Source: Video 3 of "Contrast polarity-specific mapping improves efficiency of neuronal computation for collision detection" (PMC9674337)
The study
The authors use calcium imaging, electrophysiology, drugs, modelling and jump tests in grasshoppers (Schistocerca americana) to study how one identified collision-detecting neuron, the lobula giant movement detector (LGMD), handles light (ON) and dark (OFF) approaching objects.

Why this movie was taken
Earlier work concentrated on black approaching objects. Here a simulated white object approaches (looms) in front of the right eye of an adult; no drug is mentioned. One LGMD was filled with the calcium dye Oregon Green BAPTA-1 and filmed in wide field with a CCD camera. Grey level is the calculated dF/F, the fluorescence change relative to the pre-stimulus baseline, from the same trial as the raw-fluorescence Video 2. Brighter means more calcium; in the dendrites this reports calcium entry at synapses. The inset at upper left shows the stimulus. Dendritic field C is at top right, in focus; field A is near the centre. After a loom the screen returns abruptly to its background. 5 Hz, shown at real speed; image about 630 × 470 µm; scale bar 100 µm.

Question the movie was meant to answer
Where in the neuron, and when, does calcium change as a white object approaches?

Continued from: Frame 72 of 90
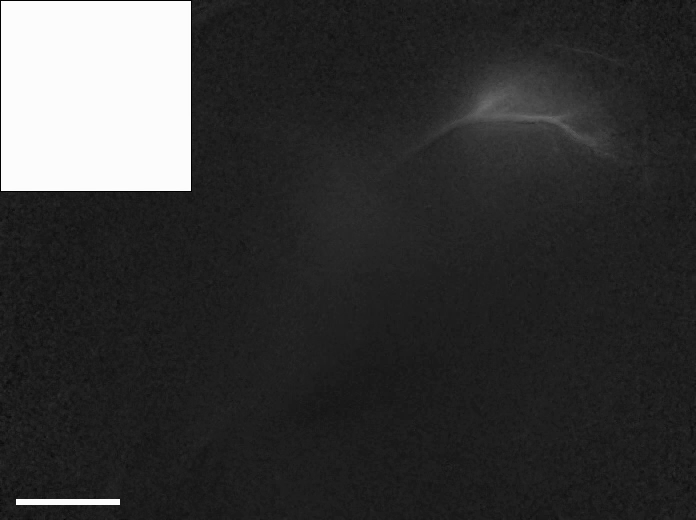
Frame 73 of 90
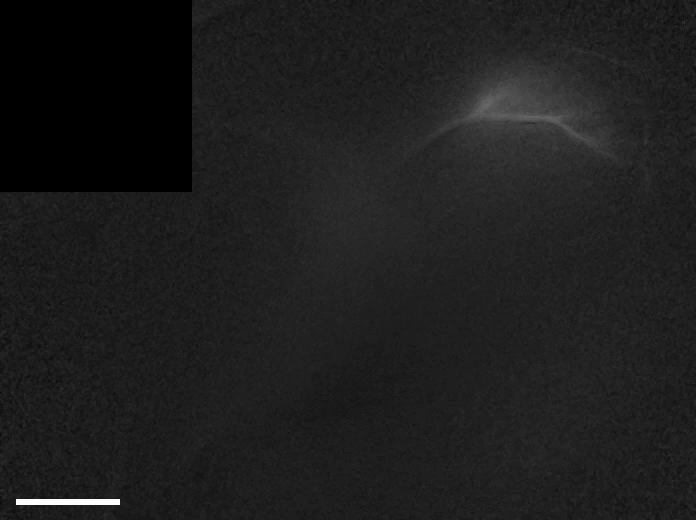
The LGMD's field A has begun to take up calcium in response to a field-wide OFF step. The screen returns from fully bright to dark by 14.4 seconds, a luminance drop that should excite OFF afferents across a wide area almost together. Within this frame the out-of-focus fan of field A lightens broadly and smoothly, by more than ten times its usual frame-to-frame variation. It is the region where an approaching black object raises calcium in this same cell.

Field C keeps losing calcium through the same interval, and the bright base of field A and the wedge show no comparable gain. The rise is faint to the eye but has no light and dark edges, so tissue movement does not explain it; scattered screen light would have fallen, not risen.

Since calcium has been reported to enter these excitatory dendrites exclusively through the nicotinic receptors of their afferents (PMC5997271), the simplest reading is OFF excitation arriving in field A. Its speed, within 0.2 seconds of the step, fits a short relay from photoreceptors through the optic lobe. Thus one cell appears to receive ON drive in field C and OFF drive in field A.

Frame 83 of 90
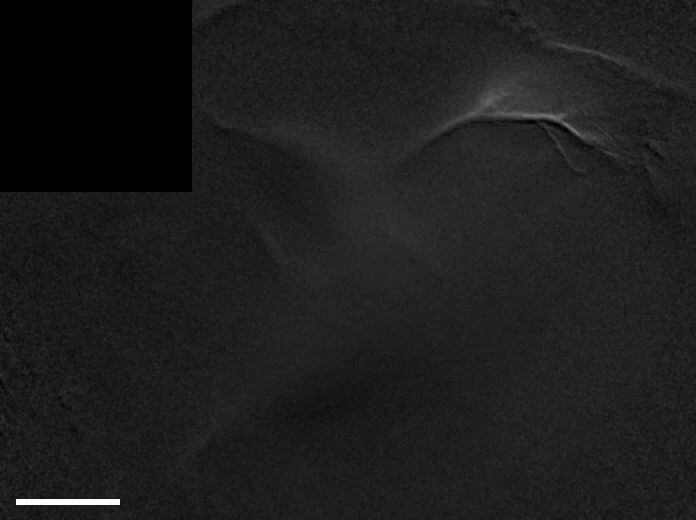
The LGMD's field A completes a small calcium response to the OFF step, while field C simply goes on clearing. The smooth lightening over field A's fan grows until about 14.8 seconds, 0.4 seconds after darkness appeared, then fades slowly, though it remains detectable at 16.4 seconds. Field C falls steadily through the same frames, with no second rise. In another trial on this cell, a step from dark to bright did the reverse: field C rose while field A kept falling. OFF and ON input therefore look segregated to the two fields.

Field A's rise is only about a twentieth of field C's loom peak. Poor focus contributes, but a black loom in this cell gives field A a much larger signal. Presynaptic inhibition that reduces field A responses to large OFF stimuli, reported earlier (PMC5997271), may limit it.

From about 15.4 seconds the tissue shifts progressively. Field C's main branch, its side branch, the strand beyond it and the outlines around field A's base gain light edges, several with dark borders, as expected when dye-filled processes move relative to the resting image. Ventilation or muscle activity may cause it. These edges start after field A's smooth rise has peaked, so they do not account for it.

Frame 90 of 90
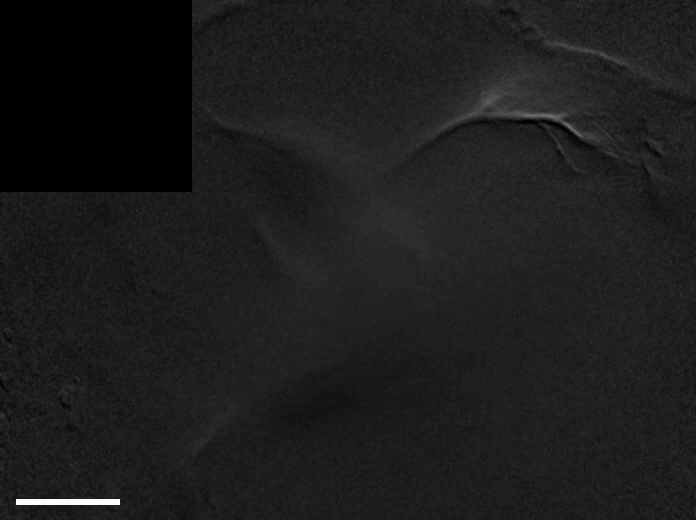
The LGMD ends the recording close to rest, with little change since 16.4 seconds: the diffuse glow at field C's inner end dims slightly by 17.8 seconds, field A's fan falls back to nearly its level before the OFF step, and no site shows fresh calcium entry. A small residue in field C 6.4 seconds after the peak, about a tenth of the peak, fits slow clearance from a buffered, dye-loaded dendrite. The main branch's sharp edge and dark border persist, so its brightness now reports displacement more than calcium. Because this shift holds instead of cycling, rhythmic ventilation looks less likely than I suggested; a sustained muscle contraction or slow drift fits better.

Over the whole trial, calcium rose first and most strongly in field C, accelerated with the expanding white edges, and fell while the screen stayed bright; darkening then raised it in field A and not in field C. That supports ON excitation in a field known mainly for inhibition, and OFF excitation in field A. The wedge, which rose and fell in step with field C, is probably spike-driven calcium in the trunk, but without voltage recording, drugs or better focus there, this trial cannot decide, nor exclude weak ON input to field A.

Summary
The LGMD pools visual input from across one eye and drives the DCMD, which warns the motor circuits of approaching objects. Its calcium showed no clear response through about 9.6 s, even after a small white object appeared at about 5.0 s. Field C then began taking up calcium, faintly by about 10.0 s and clearly by 10.6 s. The rise steepened with the expanding edges, which probably recruited more ON afferents together.

A weaker, blurred wedge across the tree, probably the trunk toward the spike-initiation zone, was faint at 10.6 s and strong by 11.2 s, when the object filled the screen. Field C and the wedge both peaked at 11.4 s and decayed in step under steady light, to about half in roughly a second, so brightening edges probably supplied most of the drive. Buffers and pumps probably set the slower tail. Darkening at 14.4 s raised calcium in field A's out-of-focus fan, peaking at about 14.8 s, while field C went on falling. From about 15.4 s, tissue movement left sharp edges, so late branch brightness does not report calcium.

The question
The movie answers this well for field C. The main calcium rise occurs there, late in the approach (frames 51-54), strengthening through frame 57, brightest just after full expansion (frame 58), and falling from frame 59. The wedge follows the same course more weakly. During the approach, field A's fan gains only a faint glow in proportion to field C, as scattered light would; after the OFF step (frames 73-75) it shows its own small rise. This supports ON excitation reaching field C, previously known mainly for inhibition, and OFF excitation reaching field A. Calcium alone cannot separate synaptic from voltage-gated entry in field C, this is one trial, and field A's poor focus means weak ON input there is not excluded.

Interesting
1. Field C's calcium spans much of the field while the object covers only about 8% of the screen's width (frame 54). ON inputs may be coarsely mapped. I am moderately unsure, because wide-field blur spreads signal. Small bright flashes at different positions, imaged by two-photon microscopy, would test it.

2. The wedge appears with a darker gap between it and field C, rises and decays in step with field C, and also appears when a black object approaches this cell. Spike-driven entry near the spike-initiation zone fits best, but field B synapses are possible. Refocus there, record voltage, and compare looms with spikes evoked by current injection. Local nicotinic block could test for synaptic entry.

3. Bright edges raise field C and darkening raises field A; in another trial on this cell, a dark-to-bright step raised field C while field A fell. I am fairly confident of this segregation for whole-screen steps. It is less certain near collision: a black loom also raises field C at its end, perhaps through spikes or some OFF input. The OFF response here is also small, perhaps because inhibition presynaptic to field A grows with stimulus size. Matched ON and OFF steps of different sizes from rest, focused on field A and imaged with a faster, lower-affinity dye, would test this.

